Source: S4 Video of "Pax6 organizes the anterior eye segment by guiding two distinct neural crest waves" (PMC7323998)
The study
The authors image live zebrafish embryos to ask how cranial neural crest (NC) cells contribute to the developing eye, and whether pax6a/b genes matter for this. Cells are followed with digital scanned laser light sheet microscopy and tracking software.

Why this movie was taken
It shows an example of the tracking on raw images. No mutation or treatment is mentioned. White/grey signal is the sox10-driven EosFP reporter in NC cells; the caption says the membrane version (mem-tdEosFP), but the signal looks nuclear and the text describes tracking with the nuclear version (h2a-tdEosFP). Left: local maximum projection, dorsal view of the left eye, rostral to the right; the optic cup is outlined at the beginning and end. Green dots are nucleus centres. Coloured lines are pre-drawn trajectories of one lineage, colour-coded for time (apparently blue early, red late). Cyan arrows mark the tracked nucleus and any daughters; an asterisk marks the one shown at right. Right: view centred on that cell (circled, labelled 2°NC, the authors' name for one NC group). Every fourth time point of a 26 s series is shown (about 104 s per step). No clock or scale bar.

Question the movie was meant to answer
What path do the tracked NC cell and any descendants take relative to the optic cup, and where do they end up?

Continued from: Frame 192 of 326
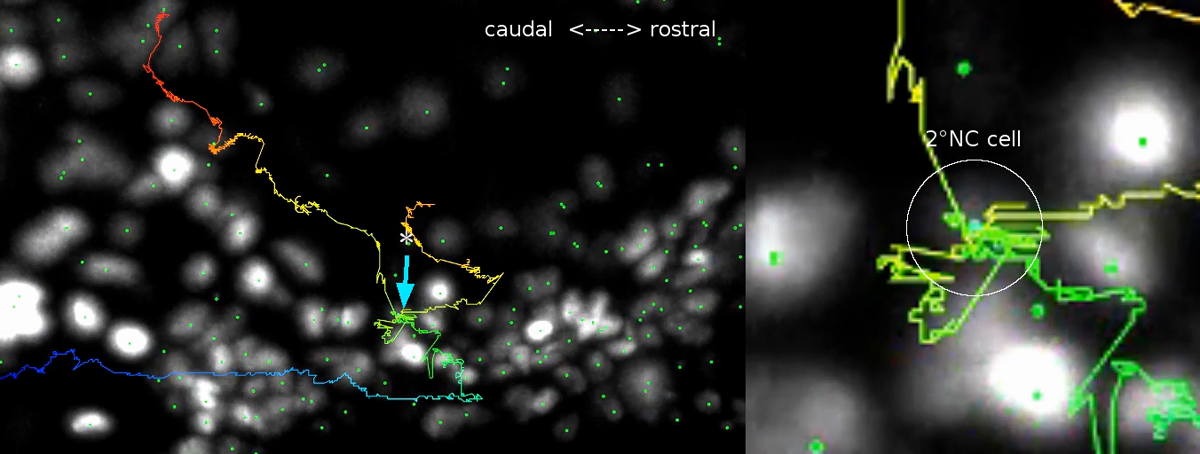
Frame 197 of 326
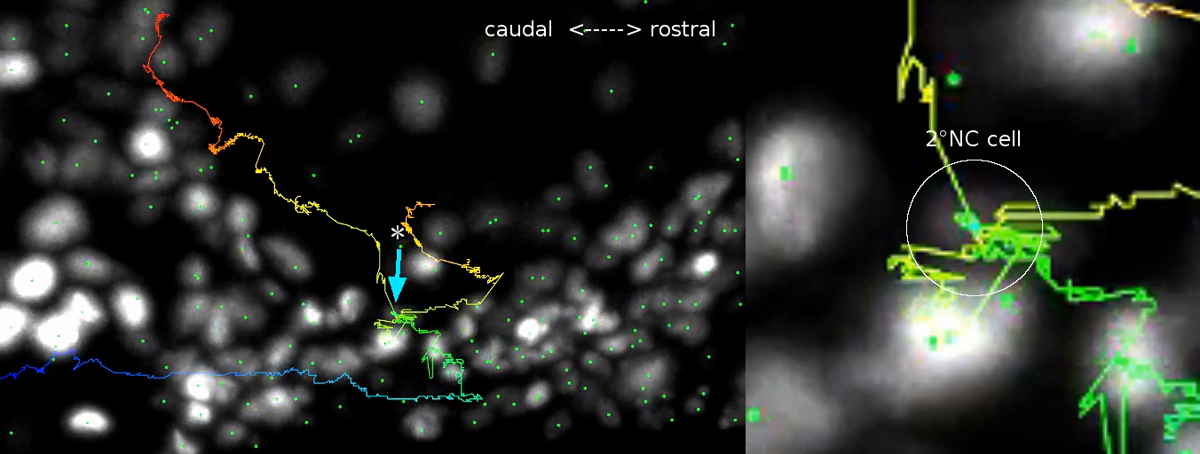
The 2°NC cell still waits at the cup margin: its marked position barely moves over about 9 min, while its neighbours rearrange within minutes. Almost no signal lies under the mark and only one position is followed, so the pause adds no evidence for division.

The bright medial crest cell carries on caudally by roughly one nuclear diameter, mostly in the first 4 min. It then slows beside the mark and ends in a broad, slanted profile with two detected centres, more likely overlapping nuclei than resolved daughters. The rostral cell that had headed toward the cup moves about another diameter laterally.

Between that cell and the mark, the dim nucleus left behind becomes a very bright, narrow bar, shifts rostrally and is gone from that spot within one sampled step. Compacted mitotic chromatin is possible, but no paired daughters follow. A stretched nucleus changing depth, or moving to the hazy profile now just medial, explains it as well.

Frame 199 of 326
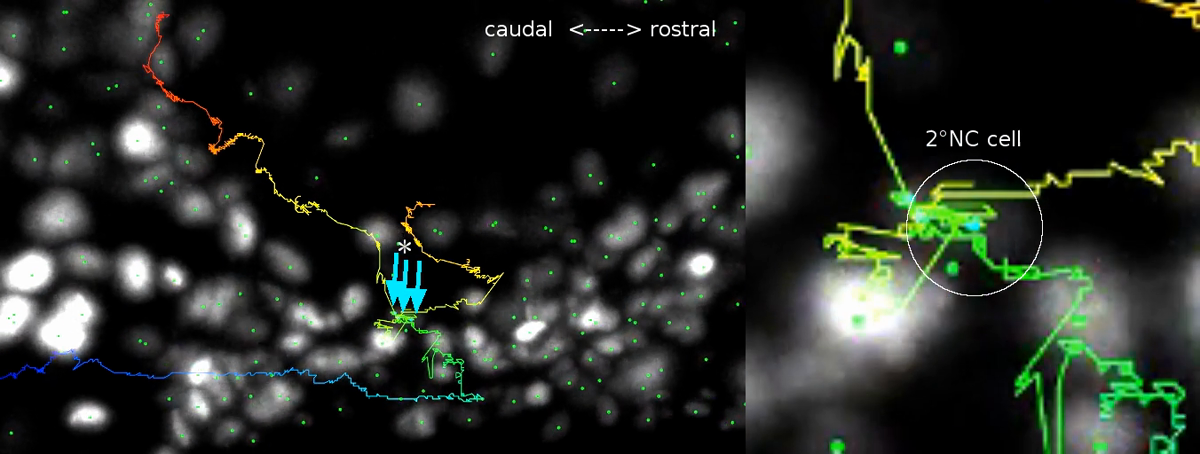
The 2°NC lineage branches here at the cup margin, but a completed division is not visible. Within one sampled step (about 104 s, hiding three time points), the single followed position becomes three, all within roughly one nuclear diameter. One division yields two daughters, and two full cell cycles cannot fit this interval. At least one branch is therefore probably a linking error or a neighbouring nucleus, even if a division underlies the others. Only faint signal lies beneath them, with no metaphase plate or separating chromatin, so the apparent rostral step of the displayed cell may simply be a switch between branches.

The bright medial neighbour stays put and rounds up with a single detected centre. Its earlier two centres may thus have been one oversplit nucleus rather than the overlap I favoured.

The cell that had gone out toward the cup dims and probably turns caudally and laterally, more than a nuclear diameter in under 4 min, as it changes depth.

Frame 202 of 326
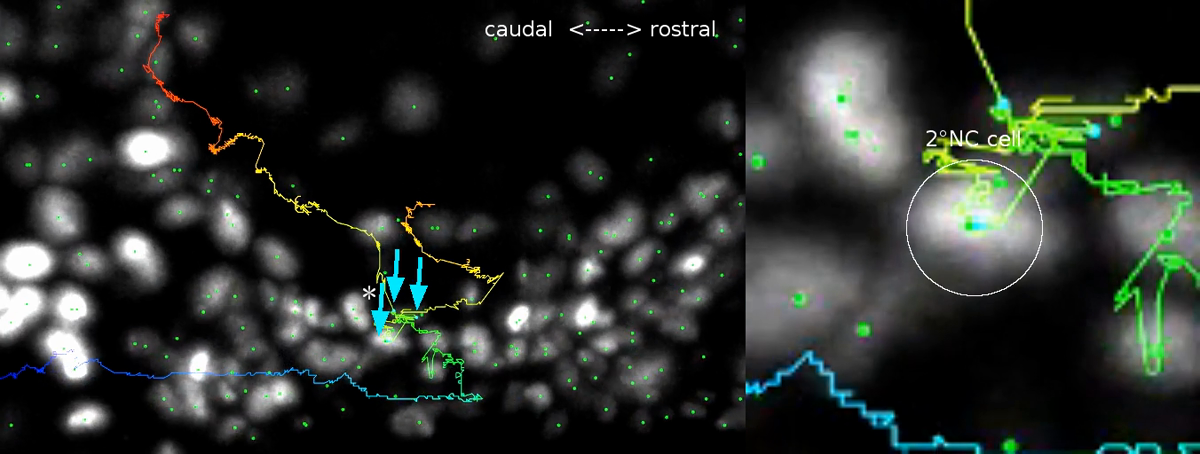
One branch of the 2°NC lineage now falls on the bright medial crest cell, but this is probably a tracking link to an existing neighbour, not a daughter travelling away. Within one sampled step, one of the three marked positions jumps caudally and medially by about one nuclear diameter, while the nucleus it lands on was already there with its own detected centre. The other two marks stay at the cup margin over faint signal, so a real division deeper down remains possible but unseen.

The newly marked nucleus then hardly moves for about 4 min. It dims and broadens rostrally, probably as it sinks or overlaps a deeper neighbour; decondensation after mitosis is less likely, because no paired chromatin was seen.

Just caudal-lateral, a crest nucleus brightens and stretches into a two-lobed profile, probably two overlapping nuclei or one bending between neighbours. A bright nucleus over the caudal cup turns rostrally and medially, so the cells' movements remain locally uncoordinated.

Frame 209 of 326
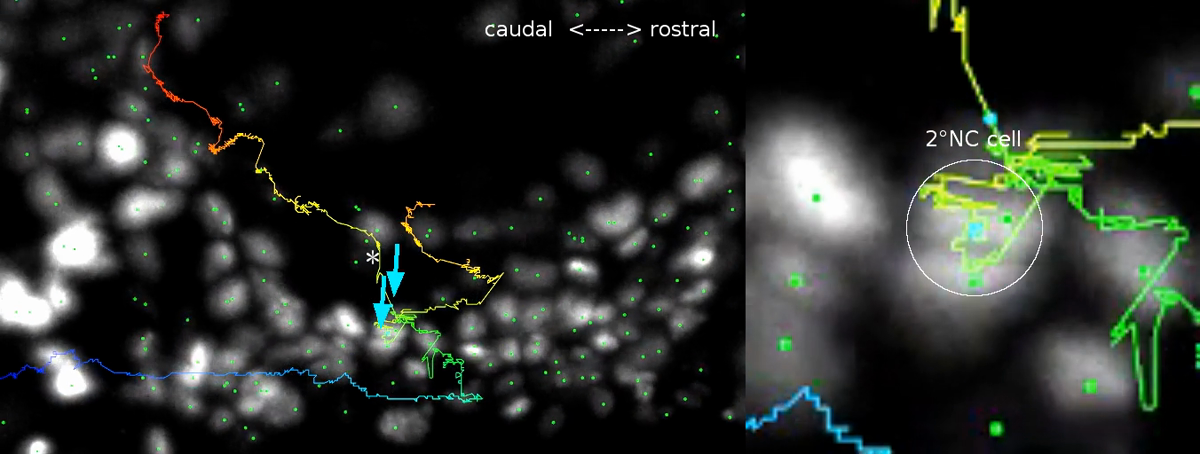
The 2°NC lineage drops from three followed positions to two within the first sampled step (about 104 s), when the most rostral mark over faint signal disappears. This supports the view that one branch was a linking error. Two positions are what one division would leave, but no separating chromatin has been seen, so the division remains unproven.

Neither remaining position travels far over about 12 min; the displayed one edges laterally by less than half a nuclear diameter. Its nucleus dims, then gives a broad, uneven profile with detected centres on either side of the mark, probably crest nuclei overlapping at different depths.

The caudal-lateral neighbour changes more. Its two-lobed profile gives way to a compact, intense nucleus at the lateral end, which then lengthens obliquely back toward the marked cell. It stays one body with one detected centre, so deformation and a depth change are likelier than mitosis. A bright nucleus over the caudal cup meanwhile turns caudally, reversing its brief rostral excursion.

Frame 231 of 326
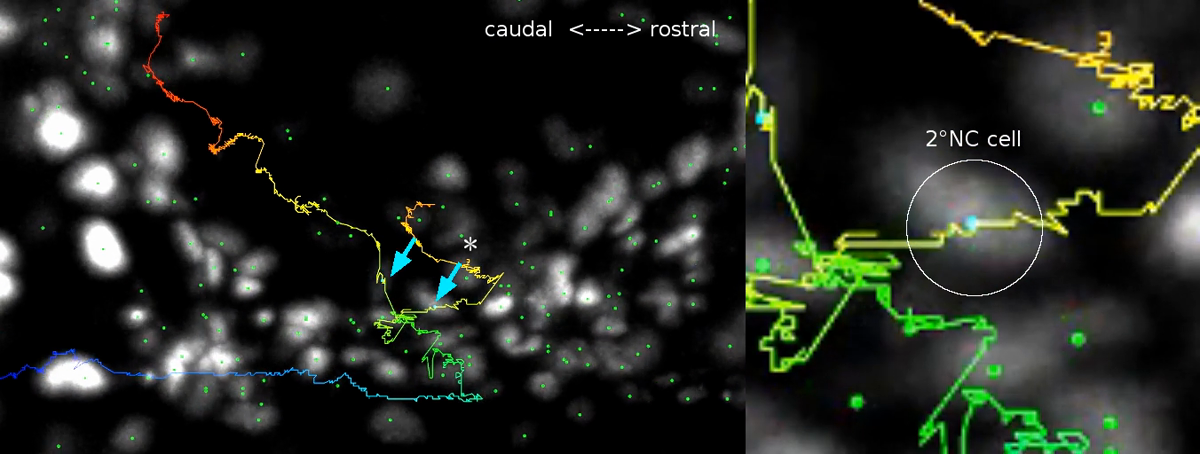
The two followed branches of the 2°NC lineage now diverge over the cup, one laterally and one rostrally, as expected if sister cells disperse, though sisterhood remains unproven. Over about 38 min the lateral branch advances roughly one nuclear diameter. For most of that time its straight, even course lies over almost no signal, so it could be a deep cell in steady migration, or positions interpolated across a detection gap.

The displayed caudal-medial branch hovers over a hazy nucleus for about 25 min, then hops rostrally and laterally by a little over two nuclear diameters in some 14 min. Twice its mark doubles and the trailing copy is dropped within one to two sampled steps; the first hop lands on a nucleus that has just brightened there. These short-lived forks come without separating chromatin. They look like choices between nearby nuclei rather than divisions, which also supports reading the extra mark in the earlier branching as a linking error.

The bright caudal-lateral neighbour rounds up, then leaves or sinks within 7 min, with no paired chromatin seen.

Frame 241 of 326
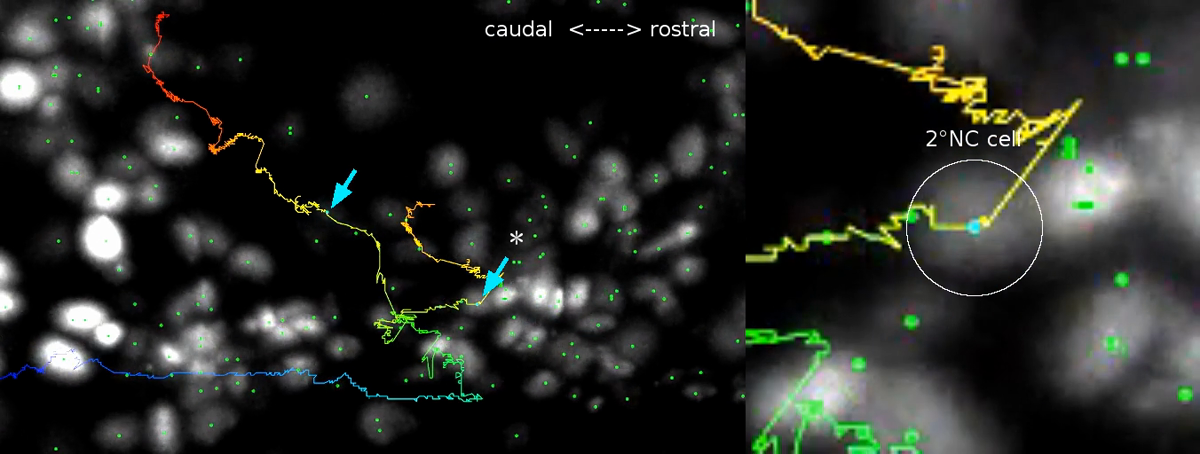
The two followed branches of the 2°NC lineage keep separating, one going caudally and laterally over the cup and the displayed one rostrally along its margin. The lateral branch covers about three and a half nuclear diameters in about 17 min, mostly in two bursts of a few minutes each. A faint nucleus now lies under its mark, at roughly a quarter of the usual nuclear brightness, and appears at each new position as the old one empties. A deep or dim migrating cell is therefore probably present, although the bursts are quick enough that one may be a relink.

The rostral branch is also better supported. A dim, hazy nucleus stays beneath its mark, with detected centres at or near it, as it advances nearly two diameters. A cell is therefore probably moving here, below the brightest projected layer.

That cell closes on a bright rostral neighbour, which shortens from an oblique oval. The neighbour's multiple centres lie within one body, so oversplitting is likelier than mitosis. Over the caudal cup, one bright nucleus heads caudally and laterally while another edges rostrally, so crest cells still disperse rather than drift together.

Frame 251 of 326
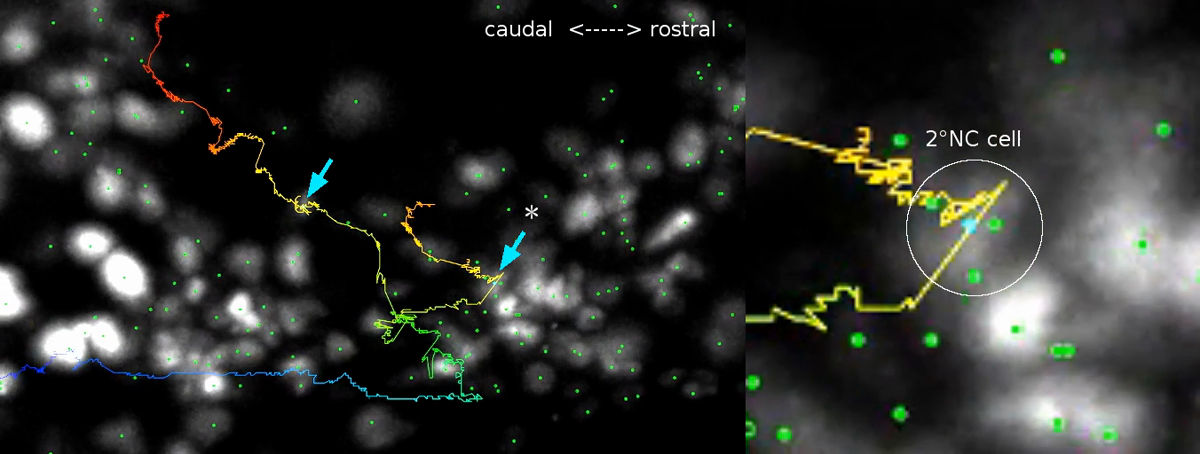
The displayed branch of the 2°NC lineage turns from rostral travel to a rostral and lateral course, slipping past its bright neighbour at the cup margin. It covers about one nuclear diameter, mostly over some 9 min, then hovers. A hazy nucleus lies near its mark, but detected centres sit beside it and the path is straight, so some of this step could be interpolation.

The neighbour shifts medially by about half a diameter, dims, then reappears bright and compact as one body. The two cells are probably passing at different depths; no paired chromatin suggests mitosis.

The other branch moves caudally by about a diameter, then pauses too. The faint nucleus beneath it brightens to about half the usual nuclear level as it moves, which strengthens the case that a real cell is travelling there, probably rising somewhat in depth.

Over the caudal cup, several bright nuclei shift medially together, some also rostrally, by up to about one and a half diameters. This qualifies my earlier picture of simple dispersal: this group shares a movement, probably tissue-driven or collective, whereas both branches head elsewhere.

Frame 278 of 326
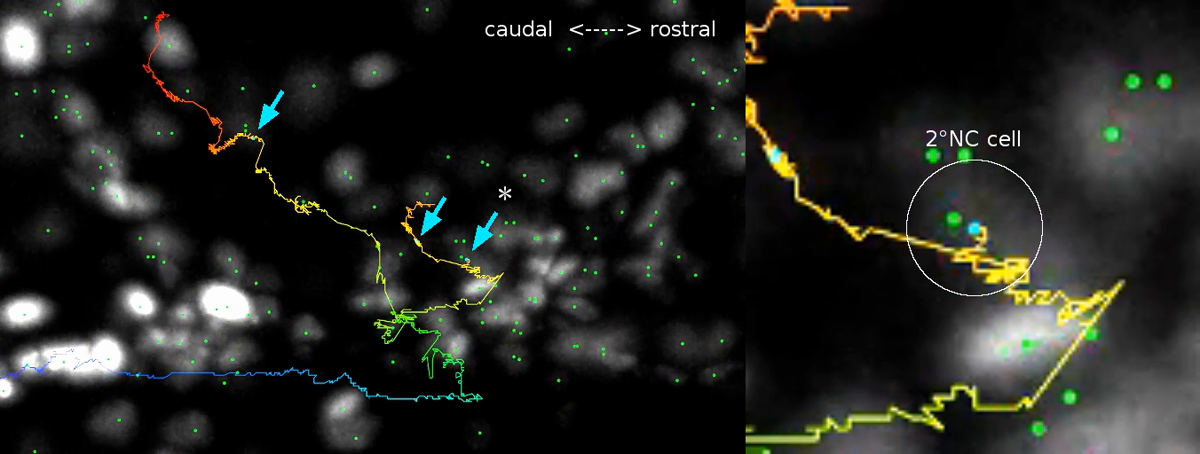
Both branches of the 2°NC lineage now go caudally and laterally, farther out over the cup. The lateral branch covers between three and four nuclear diameters in some 47 min, in bouts with a pause between. Its mark doubles for about 17 min before the trailing one is lost. The leading mark then crosses nearly empty tissue until a hazy nucleus lies near it again at the end, so its link to the faint nucleus seen before is weak, and a linking error is likelier than a division.

The displayed branch turns back from its rostral course and moves about one and a half diameters, mostly in the first 24 min, with a hazy nucleus beneath its mark for most of it. A new mark then appears more than a diameter ahead within one sampled step. Without separating chromatin, division is unproven. Elsewhere, at the caudal-medial cup margin, a bright elongated nucleus parts into two unequal bodies within a few minutes, followed by a small fragment; this could be division, nuclear breakdown or two cells parting.

The bright medial neighbour lengthens, swings toward the rostrocaudal axis and follows by about a diameter, still as one body, so crest cells may share an outward cue here. Over the caudal cup, two bright nuclei instead move rostrally and medially by about three and four diameters. Uniform drift cannot explain both, so the outward movement is probably at least partly active migration.

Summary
Cranial crest cells travel in a crowded stream between brain and eye, then spread from it over the optic cup. Times are intervals: the opening image is held to about frame 49, the last from 278, leaving about 6.6 h. From frame 50 to 97 (about 80 min) the 2°NC cell goes some seven nuclear diameters rostrally along the cup's brain-facing side. Its stream moves equally far and nuclei over the cup about four diameters, so more than half is shared tissue movement or drift; the rest is the stream sliding past the cup. By frame 118 it stops after a neighbour closes in, then turns laterally. It hovers near the cup margin for over two hours (to frame 199), its nucleus faint and probably deep, while neighbours swap places, stretch and reverse.

At frame 198 one followed position becomes three within about 104 s, without visible mitosis. Over the next 2.3 h (to frame 278) one branch crosses the cup caudally and laterally; the other goes rostrally, then turns caudally and laterally. Marks fork and drop again at 224, 229–230 and 253–263. Other nuclei move oppositely, so uniform drift cannot explain the routes; active migration probably contributes.

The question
The movie answers this partly. The lineage moves rostrally beside the cup (frames 50–97), turns at its margin (118–173), branches (198–202), and spreads over the cup (224–278). In the final held image, all three marks lie inside the redrawn cup outline in projection. One is well inside, over the caudal half; the displayed one is just inside the medial margin, slightly rostral of the middle, with an extra mark ahead of it. The outline has grown to about one and two-thirds of its starting rostrocaudal length, so part of this "entry" may be the cup extending beneath the cells. The pre-drawn tracks continue farther, but no frames show cells there.

The general route is credible. Other zebrafish imaging describes crest moving forward between brain and eye, then laterally and ventrally around the cup [PMC7044464], and this study's photoconversion movie (S6) shows labelled 2°NC cells leaving the medial side of the eye for its lateral side. Lineage identity and the number of daughters are not settled: overlaps, straight jumps and faint nuclei weaken the links. A projection also cannot show how deep the cells lie.

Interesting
Several crest nuclei leave the stream near the same place (frames 118–168). They could share an attractive cue or an opening at the cup margin. Confidence is moderate, since one bright neighbour turned back by 181. Label the cup and extracellular matrix, then test candidate signals or ablate local tissue.

Crest nuclei over the caudal cup move three to four diameters rostrally and medially while the lineage goes the opposite way (251–278). Uniform drift is excluded, but cup morphogenesis could carry some cells. Confidence is high for the divergence and low for its cause. Track retinal and crest nuclei together and subtract tissue motion.

The 2°NC nucleus fades at its turn and stays faint (118–199), and a faint nucleus later travels with the lateral mark (232–253). The cell may move deeper, perhaps between brain and eye; overlying tissue or a wrong link could also explain this. Confidence is low to moderate. Inspect depth sections and photoconvert this one cell's Eos, which would also test the branching.

